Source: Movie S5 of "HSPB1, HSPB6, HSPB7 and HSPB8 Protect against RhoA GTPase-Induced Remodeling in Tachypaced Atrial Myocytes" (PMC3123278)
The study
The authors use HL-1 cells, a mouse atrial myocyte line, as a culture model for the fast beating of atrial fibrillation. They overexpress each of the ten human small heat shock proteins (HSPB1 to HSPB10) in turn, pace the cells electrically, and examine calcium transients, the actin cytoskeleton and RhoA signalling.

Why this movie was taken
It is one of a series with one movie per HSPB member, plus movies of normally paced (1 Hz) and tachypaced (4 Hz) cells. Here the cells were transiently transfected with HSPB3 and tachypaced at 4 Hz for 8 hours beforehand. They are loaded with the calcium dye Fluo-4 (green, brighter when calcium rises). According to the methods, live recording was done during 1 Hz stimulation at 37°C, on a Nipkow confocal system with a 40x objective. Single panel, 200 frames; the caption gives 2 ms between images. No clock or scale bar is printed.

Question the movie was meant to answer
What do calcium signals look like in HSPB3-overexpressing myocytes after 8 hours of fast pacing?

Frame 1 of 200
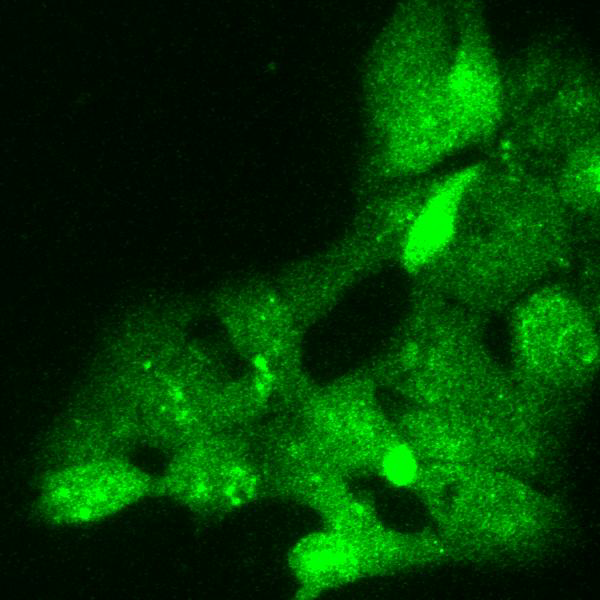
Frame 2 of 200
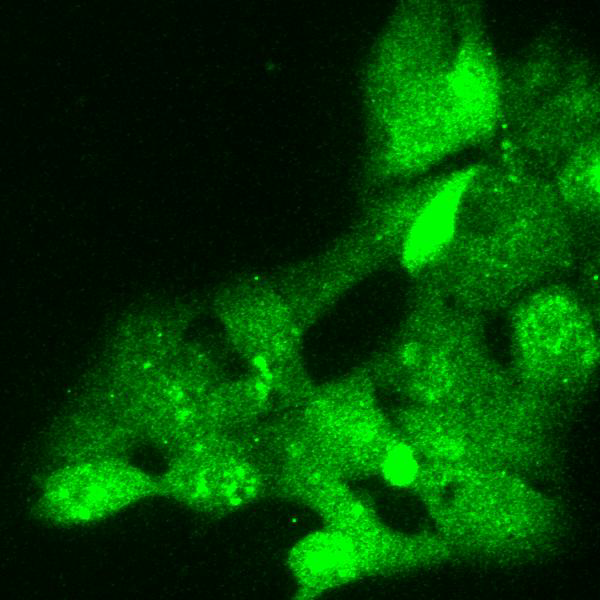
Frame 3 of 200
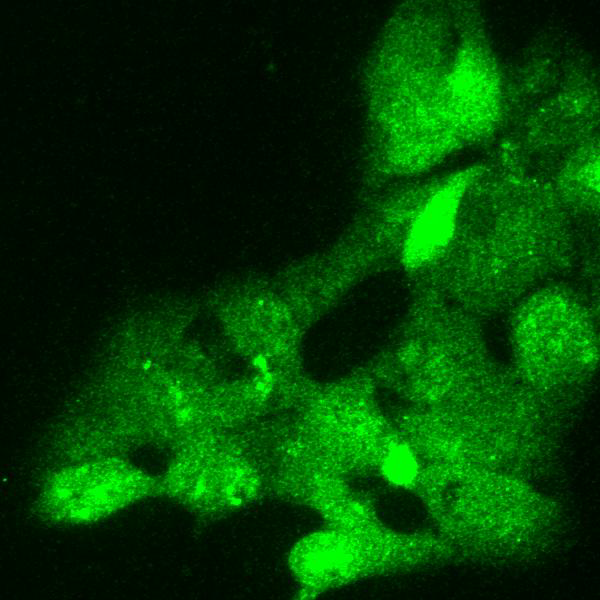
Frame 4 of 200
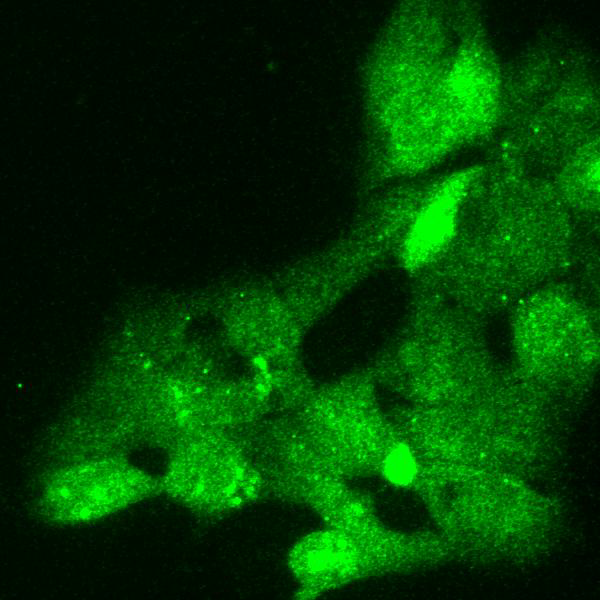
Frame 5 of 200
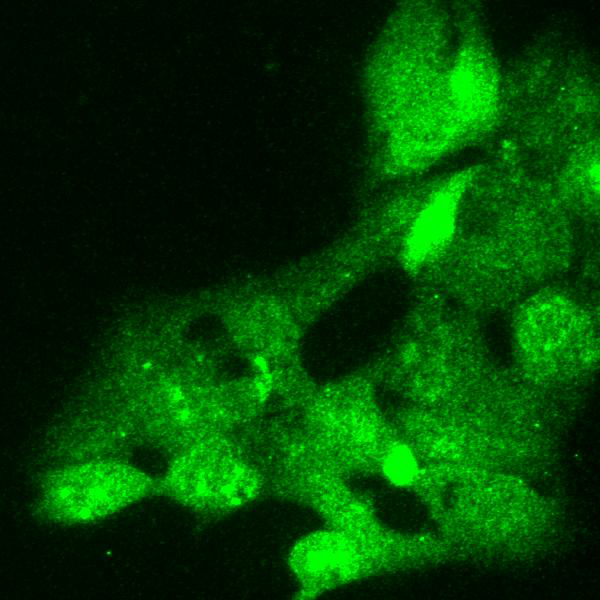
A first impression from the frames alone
One cell clears a very large Fluo-4 signal in about a second, then hardly answers the later beats. The spindle cell starts saturated, unlike almost all of the sheet. It fades to sheet level by about frames 35-45 (tips first in the contact sheets, a tapering wedge in the kymograph) and stays dim through the six later beats. It never reignites, and its surroundings keep their shape. The whole-cell fade fits the end of one large calcium release or load being pumped out, followed by refractoriness or empty stores, better than permanent overload. Sudden loss of dye through a damaged membrane would look similar. The onset was not recorded, so spontaneous release, a triggered event and injury cannot be told apart. Neither calcium overload nor HSPB3 expression is shown for this cell.

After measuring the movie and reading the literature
One overfilled heart cell clears calcium, centre last
One spindle-shaped cell in this movie starts with a very large calcium-dye signal and loses it over roughly one and a half seconds, first at its ends and last in a compact centre that may be its nucleus, and afterwards follows the later beats only weakly.

What cannot be tested comes first. There is no integrity dye, nuclear stain, caffeine pulse or recorded onset, so cause, dye retention and stores remain inference. The finding is one cell, one fade, one movie.

The fade is real. A spindle cell begins so bright that 19-36% of its pixels are clipped and falls to its neighbours' level by about frames 45-60. Surroundings, background, focus and registration stay steady. Beats come every 30 frames or so; at 1 Hz the fade takes about 1.5 s, and the caption's 2 ms cannot be right.

It clears from the ends inwards to a compact centre. Clipping explains part of the centre's delay, but in an unsaturated window it still falls more slowly, 12.8 against 8.0 frames. A nucleus is the likeliest reason: the spot is fixed, and when empty is darker than its surround (2% of 2,000 random placements as dark). Compact late spots are common in ordinary 1 Hz beats: 12 of 13 large interior spots decay at least 1.3 times later than their surround. But those spots were chosen for lateness, and only one of the 12 is clearly dark at rest, so darkness is weak evidence. Slow nuclear decay itself is known in paced rat atrial and ventricular cells (PMC10705675).

The ends' late time constants, 6-8 frames, are near the upper range of ordinary beats (medians 5 and 7). That fits normal pumping after a large elevation. Leakage of dye is less likely because the area stays about 70 units above background, but underlying cells could supply that light.

One measurement corrected my earlier reading. With stray light reduced, the spindle's interior follows later beats with slope 0.36, barely above a chance limit of 0.27, against 0.63-0.75 in the rings around it. So 'hardly answers' is fair. It does not prove refractoriness or empty stores: four other areas in this weak sheet answer less, and this cell's earlier beats were never seen.

Repeats are few. Of five other movies opened, plain 4 Hz has one smaller fade; HSPB2 has one that may be just a large first beat; three have none of this form. Their centres lag only slightly. Nothing ties the event to HSPB3.

A touching patch ignites with beat two and flickers until about frame 80: one coincidence, no test of a link.

The paper's Figure 1, S1 and the passages read show only regular beats and averages. I judge this an unreported but ordinary case of one cell clearing a large calcium signal.

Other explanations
Dye loss through a damaged membrane (about 17%, raised). For: never reignites; the interior's beat is barely above chance and grades up into the neighbours (0.36, 0.63, 0.75), so the residue and its beat may be stray or underlying light. Against: settles at about 70 above background, at sheet level, not at the hole's ~17; ends fall at about the pace of normal beats.
Injured or disturbed cell recovering with dye kept (about 10%). For: two movies (S5, S2) hold a cell already high at frame 1. Against: no direct sign of injury. Cause untested.
Focus, out-of-plane contraction, bleaching, display scaling (<2%). Against: stable surroundings, sharpness and background.
Tips first only from thickness or clipping (about 15% for this sub-claim). For: early core clipping; S2 and S4 fades show only a slight centre lag. Against: lag in the unsaturated window; late spots in unclipped 1 Hz beats.
Slow centre is not nucleus but a thick perinuclear region (about 25-30%). For: late spots in 1 Hz are mostly not darker at rest. Against: dark compact oval here.
HSPB3 effect: no support from one cell; HSPB3 expression of this cell is unknown and a smaller fade occurs in plain 4 Hz.

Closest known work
Nearest, opened in passages: PMC10705675, paced adult rat atrial and ventricular myocytes with a delayed nuclear transient that decays much more slowly than the cytosol. Same: compact late compartment, if ours is the nucleus. Differs: ordinary paced beats, known nucleus. Left as new: only that one HL-1 cell shows it while clearing a large event out of step with its sheet.
PMC5349585 (opened, passages): nuclear half-decay measured separately in neonatal rat cardiomyocytes.
PMC7771078 (opened, passages): laser-killed cardiomyocyte loses Fluo-4 signal; neighbours load and recover over tens of seconds. Same kind of loaded-then-cleared cell; known injury, far slower.
PMC6062622 (opened, passages): asynchronous spontaneous release in some myocytes of a paced preparation, drug-provoked.
PMC3596315 (opened, passages): HL-1 Fluo-4 cultures with irregular responses to pacing.
PMC4290493: opening of abstract only.

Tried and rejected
Rejected: drift, focus, bleaching, duplicated frames. Withdrawn after recheck: that the spindle answers later beats as well as its neighbours; that resting darkness by itself marks a nucleus; that S4 is a clean repeat. First detrended slopes used masks that let in neighbour light. Beat averages over the first two beats were unusable because of the fade. The late-spot finder also returned edge rims and noise (31 and 17 raw hits), so only large interior spots were counted. F/Frest 2.5-3.5 is a lower bound because of clipping. Upper tip falling 7 frames before the lower tip was not interpreted. Literature searches found no report of this single-cell event in HL-1.

